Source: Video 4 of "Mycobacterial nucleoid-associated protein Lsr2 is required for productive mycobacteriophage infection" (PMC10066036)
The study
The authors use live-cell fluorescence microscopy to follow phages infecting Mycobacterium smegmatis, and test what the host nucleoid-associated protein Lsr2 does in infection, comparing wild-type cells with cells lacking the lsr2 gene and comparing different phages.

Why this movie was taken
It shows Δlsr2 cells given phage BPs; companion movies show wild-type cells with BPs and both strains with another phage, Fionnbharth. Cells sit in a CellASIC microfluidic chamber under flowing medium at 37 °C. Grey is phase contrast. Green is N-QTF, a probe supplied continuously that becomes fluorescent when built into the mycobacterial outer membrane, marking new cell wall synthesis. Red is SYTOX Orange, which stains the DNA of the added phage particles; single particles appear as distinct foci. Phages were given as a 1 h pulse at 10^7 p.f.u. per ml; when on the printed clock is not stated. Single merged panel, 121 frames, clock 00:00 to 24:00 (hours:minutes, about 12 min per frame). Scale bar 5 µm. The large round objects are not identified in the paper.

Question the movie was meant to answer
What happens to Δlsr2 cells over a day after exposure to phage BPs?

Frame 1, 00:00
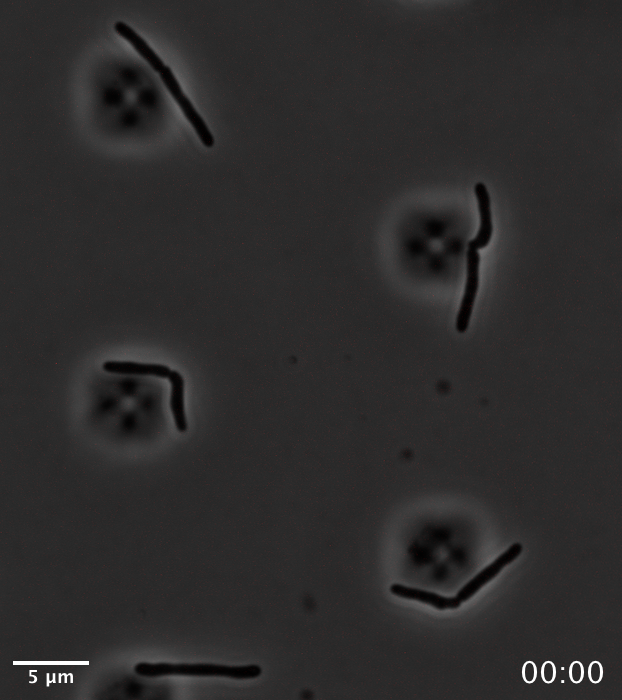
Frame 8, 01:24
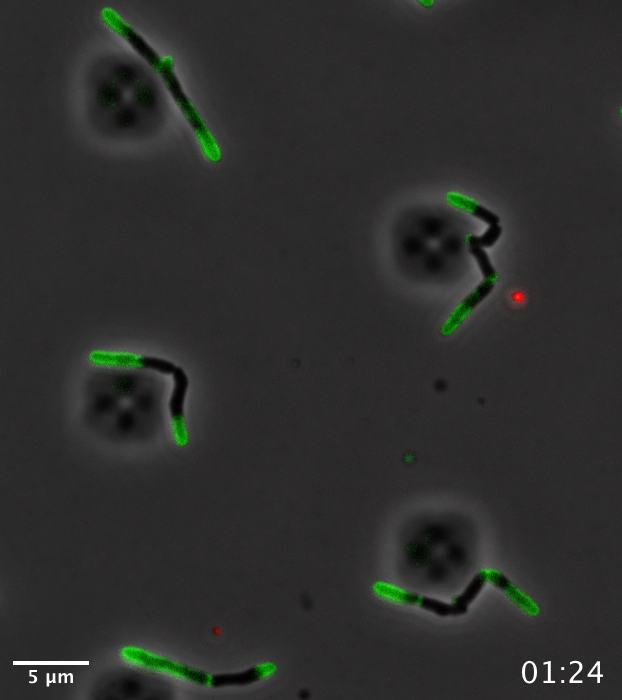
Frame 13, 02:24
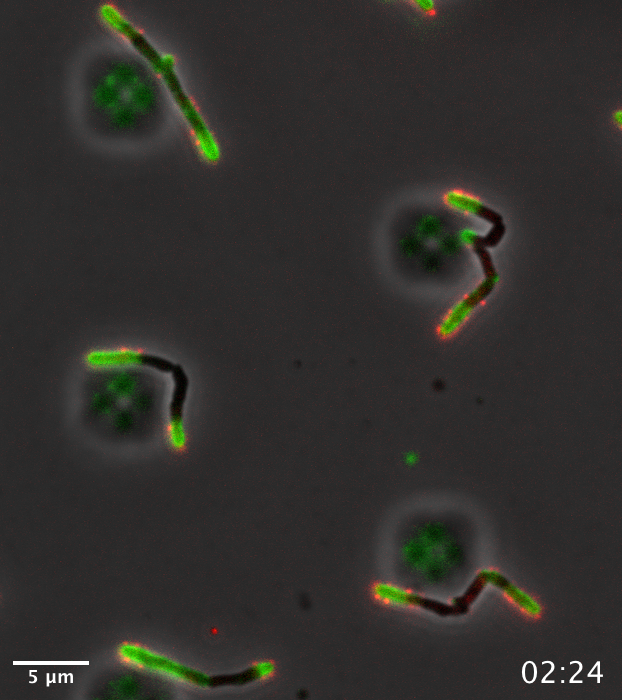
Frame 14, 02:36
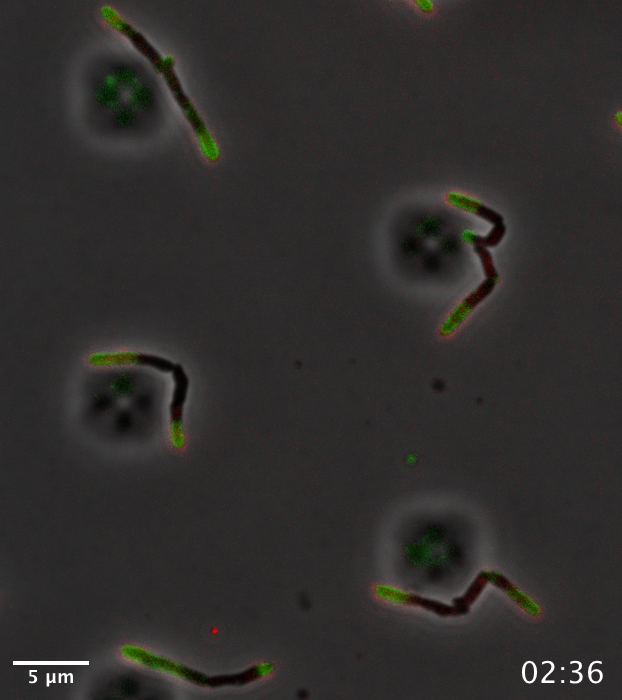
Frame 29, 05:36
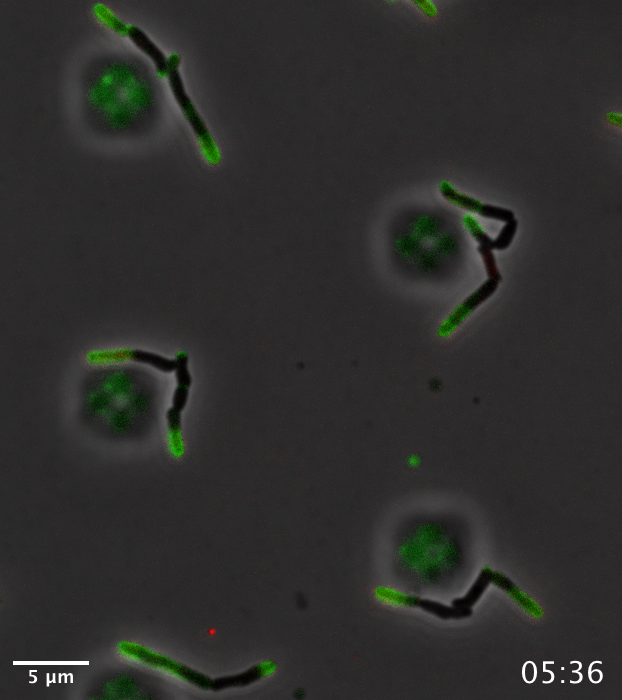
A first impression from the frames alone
BPs particles adsorb preferentially to recently labelled envelope. Seen: SYTOX Orange foci appear in numbers between 01:24 and 01:36. They crowd the N-QTF-bearing poles, at a density the notes put at roughly ten times that on unlabelled wall, and the old elbows stay nearly bare. Known: BPs needs trehalose polyphleates to infect M. smegmatis. Inference: the receptor or co-receptor is richer, or less masked, in freshly made envelope, so a cell's growth geometry sets where it is hit. Pole curvature or better exposure to flow at free tips could mimic this.

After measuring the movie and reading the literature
Phage BPs crowds onto newly built cell wall
In all four measured cell chains of this movie, phage BPs sat more densely on recently built wall than on old wall (about fourfold overall), a further example of what the source paper already concludes for mycobacteriophages in general.

No movie here has arrested cells, receptor mutants or unlabelled-probe controls with wall age marked, so why BPs lands where it does is untested. What follows is where it lands.

Mycobacteria lengthen at their poles and divide at septa. A probe fed for an hour before phage marks the young envelope and leaves old mid-cell wall dark. No red foci lie on the cells before the pulse; they appear between 01:24 and 01:36. Using green from before phage arrived, young wall carries 0.93 foci per µm and old wall 0.21, about fourfold (2.9 to 6.7 in single frames), and young exceeds old in 4 of 4 measured chains. The reader's tenfold holds only in one frame with a strict cut-off.

Free tips could mimic this. On straight flanks 2-7 µm from a chain end the contrast is still 0.77 against 0.24 per µm, in 4 of 4 chains. Exposure or position also matters: tips are twice as crowded as young wall farther back, and beyond 7 µm the few foci show no difference.

Pooled, the bias recurs in wild-type cells with BPs and in both strains with Fionnbharth. Chain by chain on matched flanks it is weaker for wild-type BPs, 2 of 4, against 6 of 6 and 6 of 7 for Fionnbharth. The firm BPs claim therefore covers four Δlsr2 chains; for wild-type it is a pooled trend. Richer or less masked receptor in young wall is a fair inference, and the need of BPs for trehalose polyphleates is known, but nothing here links the two.

The finding is mostly spoken for. The paper's abstract makes the general claim; Fig. 2 quantifies Fionnbharth, the text adds Muddy and Adephagia with the same receptor idea, and Fig. 3c prints this field. New is only the controlled BPs ratio.

A side measurement may be worth more. When phage supply stops, bright BPs foci vanish within one frame in 3 of 3 movies (36 to 0, 46 to 4, 65 to 5), and in 0 of 3 Fionnbharth movies (57 to 54, 120 to 120, 34 to 33). Weak red remains on the cells, so detachment, rapid DNA ejection and dye loss all stay open. I found no statement of it in the source. Capsid-labelled phage and faster imaging through washout would separate them.

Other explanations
1. Flow or free-tip exposure, or curvature, alone. For: tips are densest; no contrast beyond 7 µm; S11 foci line outward cells and distal tips, ring interiors look sparse by eye. Against: 3.1x on straight flanks, 4 of 4 chains. Side-to-side exposure was not measured. Probability it explains all 0.12; that it adds 0.6.
2. Bleed-through or display artefact. For: merged, contrast-adjusted video. Against: 0 foci before the pulse with bright green; foci punctate, outside the green outline. Probability 0.02.
3. The probe itself attracts virions. For: probe always present with phage in N-QTF movies. Against: S11 without N-QTF still shows tip foci, but wall age is unmarked. Probability 0.07.
4. Chain geometry makes young wall and exposed wall nearly the same thing; only partly separable with four chains.

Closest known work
PMC10066036 (source, opened) is nearest: same claim, method and field; quantified for Fionnbharth, pictured but not quantified by wall age for BPs. Left as new: the BPs density ratio with tip and bend controlled, in 4 Δlsr2 chains.
PMC10465359 (opened): TPPs needed for BPs and Muddy adsorption, probably co-receptor; wild-type BPs adsorbs relatively poorly to M. smegmatis. No mapping to new wall in the passages returned.
PMC5596344 and PMC11670125 (not opened, abstracts only): polar wall growth without phage; single-virus residence times.

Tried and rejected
Bleed-through rejected. Green class fixed before phage and repeated with same-frame green. Tip and bend rejected as sole cause in Δlsr2+BPs, but not cleanly in WT+BPs (2 of 4 chains). Tenfold figure not upheld. Graded response with green intensity: present in Δlsr2+BPs and WT+Fionnbharth, absent in WT+BPs and Δlsr2+Fionnbharth (0.12 vs 0.12). One pillar fragment was segmented and excluded. After frame 13 the detector picks up faint grain in BPs movies, so only contrast above 40 was used for the loss. Green dims in frame 9 of the main movie for unknown reasons. Not done: formal septum count, exposure by side.

